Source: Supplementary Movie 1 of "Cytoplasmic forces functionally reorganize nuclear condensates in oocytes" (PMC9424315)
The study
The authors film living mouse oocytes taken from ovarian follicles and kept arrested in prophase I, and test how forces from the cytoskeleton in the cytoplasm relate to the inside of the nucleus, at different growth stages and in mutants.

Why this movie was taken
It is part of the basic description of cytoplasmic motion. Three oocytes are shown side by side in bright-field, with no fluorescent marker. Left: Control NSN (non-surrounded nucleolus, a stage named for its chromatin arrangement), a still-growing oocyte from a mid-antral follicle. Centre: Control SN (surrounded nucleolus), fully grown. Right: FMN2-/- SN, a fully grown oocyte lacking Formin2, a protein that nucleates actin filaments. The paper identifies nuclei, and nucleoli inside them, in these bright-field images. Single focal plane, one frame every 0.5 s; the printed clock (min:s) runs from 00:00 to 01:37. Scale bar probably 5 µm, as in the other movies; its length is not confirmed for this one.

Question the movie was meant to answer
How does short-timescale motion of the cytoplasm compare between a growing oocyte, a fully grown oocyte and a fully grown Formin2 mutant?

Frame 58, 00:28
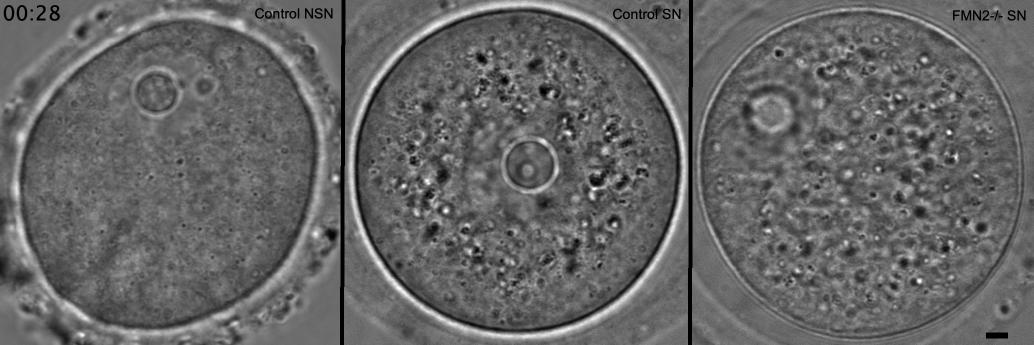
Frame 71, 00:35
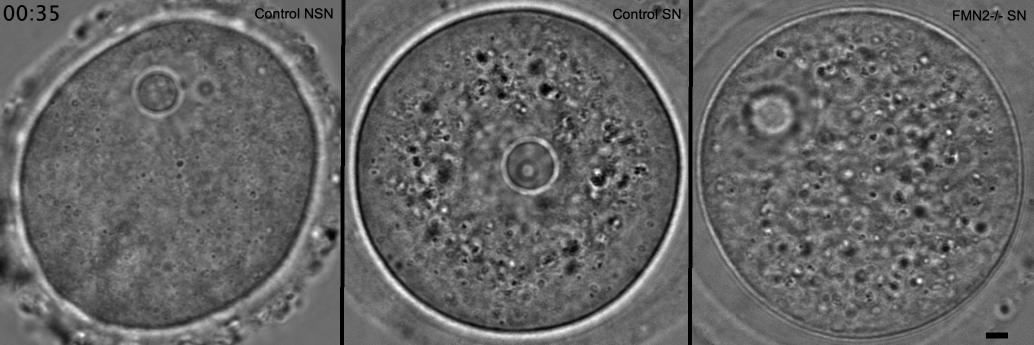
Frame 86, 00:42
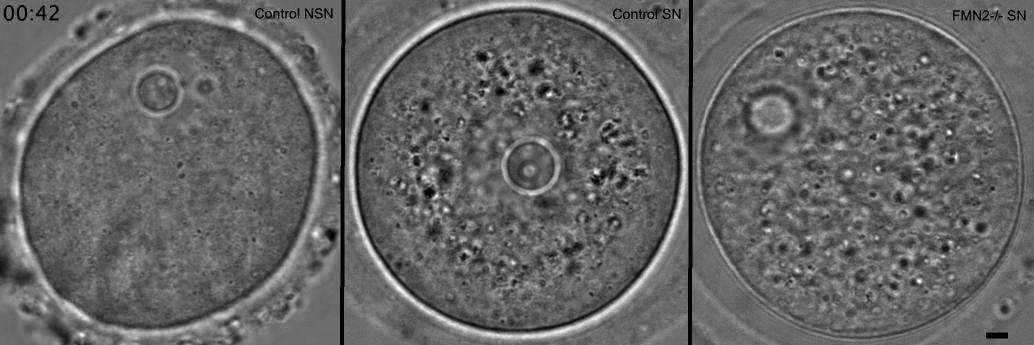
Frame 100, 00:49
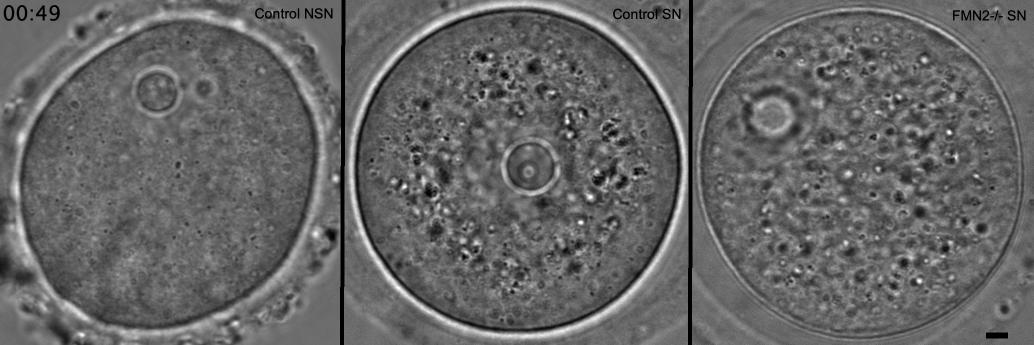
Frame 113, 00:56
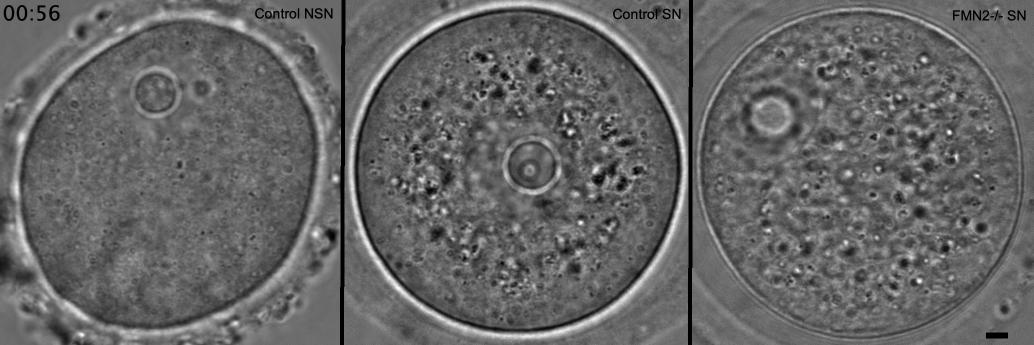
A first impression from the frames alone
The mutant nucleolus drifts through a nearly motionless cytoplasm. From the notes: the nucleolus drifts about 0.6 µm, mostly between 00:28 and 00:55, while neighbouring granules stay within about 0.1 µm. In the controls nucleolar motion could be passed on from the moving cytoplasm; here that explanation is weak. Possible sources are motion of the nucleolus within the nucleus, remaining microtubule-based forces on the nucleus, or nuclear rotation (inference). It suggests that nucleolar wandering is not purely a readout of Formin2-dependent stirring.

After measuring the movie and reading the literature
Mutant nucleolus wanders while nearby cytoplasm barely moves
In one mouse egg cell that lacks Formin2 and hardly stirs its cytoplasm, the nucleolus still wanders by about half a micrometre in half a minute, an amount that a plain random walk would often give; what drives it is untested.

What could not be tested comes first. Nothing here separates thermal motion from microtubule forces, no envelope marker is present, and only three mutant nuclei could be tracked. Of these, one shows the motion at the reported size and two do not.

Formin2 builds the actin mesh that stirs the mouse oocyte, so a nucleolus moving in the mutant stands out. In the mutant panel it moves 0.56 µm, mostly downwards, between frames 58 and 112; an edge fit agrees in that window, with constant radius. All 57 automatically chosen granules move less, median 0.06 and maximum 0.21 µm. An object outside the cell stays still, so focus or stage drift is a poor explanation. Micrometres assume a 5 µm bar.

The motion is probably mostly inside the nucleus. Bands I take to be its boundary stay within 0.17 µm in 16 of 24 directions. The other eight, mostly facing the cortex, gave larger or unreliable shifts. On that side the thin strip of cytoplasm is also more active than elsewhere at the same depth, and some granules near the nucleus move 0.2-0.33 µm by the end. So 'nearly motionless' is right for the bulk, not everywhere. Whether the strip pushes the nucleus is unresolved: its correlation with nucleolar speed fades as pixels near the nucleolus are removed.

'Drift' is too strong. A random walk with the measured diffusion gives as large a displacement in 25-36% of simulations. From 20 to 40 s the track spreads faster than diffusion, but not beyond chance (P about 0.1).

In Movie 4 the fully grown mutant nucleolus moves 0.27 µm in 49 s, with an MSD at 20 s below every equal window of the Movie 1 cell. The growing mutant nucleolus does not move detectably.

The paper calls mutant nucleoli immobile, yet states that residual microtubule-based forces remain and plots non-zero speckle motion in the mutant, with and without nocodazole. Its model includes nucleolar diffusion without activity, estimated from the supplement of reference 11, which I could not open and which may hold this result.

The first reader's conclusion, that nucleolar wandering is not purely a readout of Formin2-dependent stirring, fits this one cell and is largely built into the paper's own model. What remains is that 'immobile' is not strictly true for one cell over 100 s. The test is to film envelope, chromatin and nucleolus in many mutant oocytes, with and without nocodazole and energy depletion.

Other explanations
1. Local forces on the cortex side of the nucleus, about 20%. For: that strip is the active one and the outer band there is unsteady. Against: its correlation with nucleolar speed falls 0.63, 0.45, 0.36, 0.24 (last P 0.14) as pixels near the nucleolus are excluded, as optical cross-talk would. An earlier 0.79 included nucleolar pixels and is withdrawn.

2. Nuclear rotation, about 5%. Against: no coherent rotation in the flow field. Rotation about an axis in the image plane is not excluded.

3. Focus or stage drift, under 5%. Against: static outside object, static granules, constant radius. A small z motion of the nucleolus itself is likely, since its fringe changes.

4. Passive carriage by neighbouring granules, under 5%: granule 5 s steps correlate with nucleolar y steps at only -0.29 to 0.36.

5. Tracking error, under 2%.

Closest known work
PMC9424315 (source, opened by keyword plus figures): the nearest paper opened. Same mutant, residual agitation and non-zero speckle diffusion. Left as new: a nucleolar track in one live FMN2-/- cell that is not strictly 'immobile'.
PMC7054987 (Colin 2020, J Cell Biol, opened by keyword): active diffusion centres nuclei and oil droplets in mouse oocytes. Differs: objects in the cytoplasm, not a nucleolus in a nucleus.
Ref. 11 of the source (probably Almonacid 2019, Dev Cell, from memory): not found by my search, not read. The source says it gives nucleolus mobility and, in its supplement, nucleolus diffusion against stirring. It may already contain this result, so novelty cannot be claimed.
PMC5688094 (Drosophila; listing only): different system.

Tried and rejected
Focus or stage drift and splices. Coherent nuclear rotation. Directed drift: not needed, though slight persistence at 40 s is possible. Strip coupling: 0.79 in a check was contaminated by nucleolar pixels and weakened to 0.24. Carriage by neighbouring granules. Control granule MSDs are not used for ratios (track loss). Repeat in Movie 4: weak in one nucleus, absent in the other.

